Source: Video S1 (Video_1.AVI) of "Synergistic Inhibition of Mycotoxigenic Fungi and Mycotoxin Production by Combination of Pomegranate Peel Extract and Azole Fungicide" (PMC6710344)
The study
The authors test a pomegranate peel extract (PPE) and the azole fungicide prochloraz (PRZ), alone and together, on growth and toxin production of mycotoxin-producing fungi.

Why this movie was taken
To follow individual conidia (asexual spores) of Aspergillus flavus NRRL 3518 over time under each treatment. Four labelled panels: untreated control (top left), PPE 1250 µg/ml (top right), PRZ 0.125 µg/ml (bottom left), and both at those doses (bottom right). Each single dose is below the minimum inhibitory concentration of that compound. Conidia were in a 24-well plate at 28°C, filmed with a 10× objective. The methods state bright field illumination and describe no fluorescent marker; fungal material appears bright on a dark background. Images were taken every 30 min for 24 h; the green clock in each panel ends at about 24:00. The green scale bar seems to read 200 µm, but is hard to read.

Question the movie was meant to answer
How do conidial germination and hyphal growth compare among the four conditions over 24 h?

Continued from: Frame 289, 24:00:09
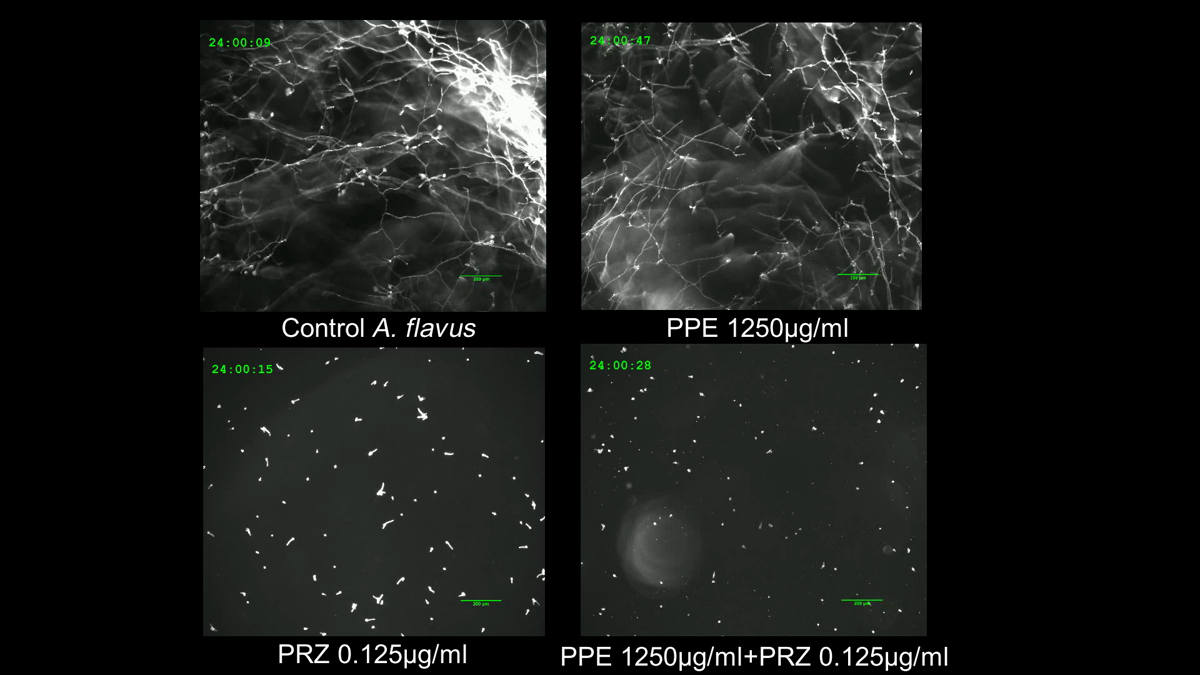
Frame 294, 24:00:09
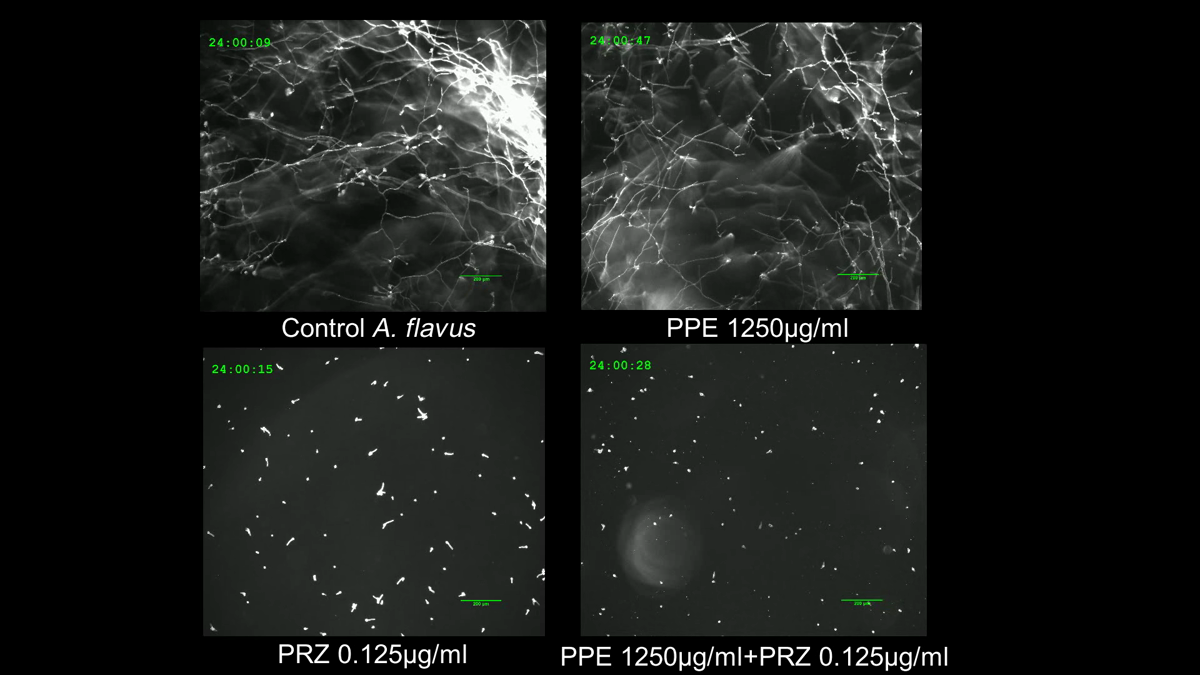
The fungus shows no growth in any well because no biological time has passed: all four panel clocks still show the 24:00 time point. The fixed tips in the control and PPE mycelia therefore do not mean extension has ended, and the unchanged PRZ-only and combined bodies add nothing to the case for arrest.

The held view does show how uneven the response to prochloraz alone is: rods and forks lie beside conidia that are still compact, roughly three to two. Spores probably differ in stored sterol, in residual CYP51 activity or in when they fixed polarity, so a dose below the inhibitory concentration lets some emerge and holds others back. Under the combination compact spores predominate, about two in three, and the rest are only slightly elongated, as if PPE shifts more of the population below the threshold for emergence and shortens what does emerge. That is a guess from one field per treatment; replicate counts and recovery in drug-free medium would test it.

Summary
*Aspergillus flavus* conidia leave dormancy by restarting metabolism and swelling. They then fix a polarity site, and secretory vesicles delivered to the tip build membrane and wall (known from other work). Single untreated spores stayed compact through 3:00, while one clump began to lengthen at about 2:30. Several spores had germ tubes by 5:30-6:30 and most by 9:30. Tips advanced up to about 1 µm per minute, if the bar reads 200 µm, and new axes multiplied them, giving overlapping colonies by 14:00-17:00 and a dense mycelium by 22:00-24:00. From about 20:00, short control stalks swelled at their ends into knobs. PPE-exposed spores germinated later and less evenly, but leading tubes reached the control's pace, formed a network by 20:00-22:00 and were still extending at 24:00. Under PRZ, spores swelled, the first single-spore rods appeared at 13:00-14:00, and by 24:00 about 60% had lengthened by more than 10 µm. The longest bodies reached about 70 µm, some of them clumps, and kept growing at only a few micrometres per hour; limited ergosterol is the likely cause. Combined-treatment spores also brightened and broadened, as in swelling, but two in three stayed compact to 24:00.

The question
Germination and growth rank control, then PPE, then PRZ, then the combination. PPE mainly delays; PRZ delays and severely stunts; together they hold most spores at or near emergence without a complete block. By 14:00 PPE is clearly separate from the PRZ treatments. PRZ alone and the combination look alike until about 17:00, then diverge: by 24:00, 36% of PRZ-only spores but 10% of combined spores had gained more than 20 µm. The movie answers the visible comparison clearly for these fields, but only partly as a general result: there is one field per treatment and starting density differs. It cannot distinguish synergy from additive action, or arrest from death.

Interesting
Rounded knobs, roughly 15-20 µm wide, form at the ends of new short stalks in the control from about 20:00 and become common by 24:00; none is evident under PPE. They could be young conidiophore vesicles or swollen tips. Submerged *A. nidulans* hardly makes conidiophores (PMC4929475), so contact with air may matter. Confidence: good that they are new, moderate on identity. Later imaging for spores and a *brlA* reporter would test it.

Combined-treatment spores grow brighter and broader over the first 14 h, while static debris in that well does not. They therefore probably leave dormancy and swell, and the block falls around polarization, not at waking. Confidence: moderate, since spores are barely resolved. Higher magnification, and washout after swelling, would test it.

PRZ alone separates polarity from extension: spores make rods and forks that lengthen about ten times more slowly than control hyphae. Voriconazole likewise delayed hyphal outgrowth in *A. fumigatus* without preventing germination (PMC6447639). Forks could mean that polarity moves to new sites when a tip is starved, or could be clumps. Confidence: good on stunting, low on forks. Sterol and tip-vesicle markers, plus drug washout, would test it.

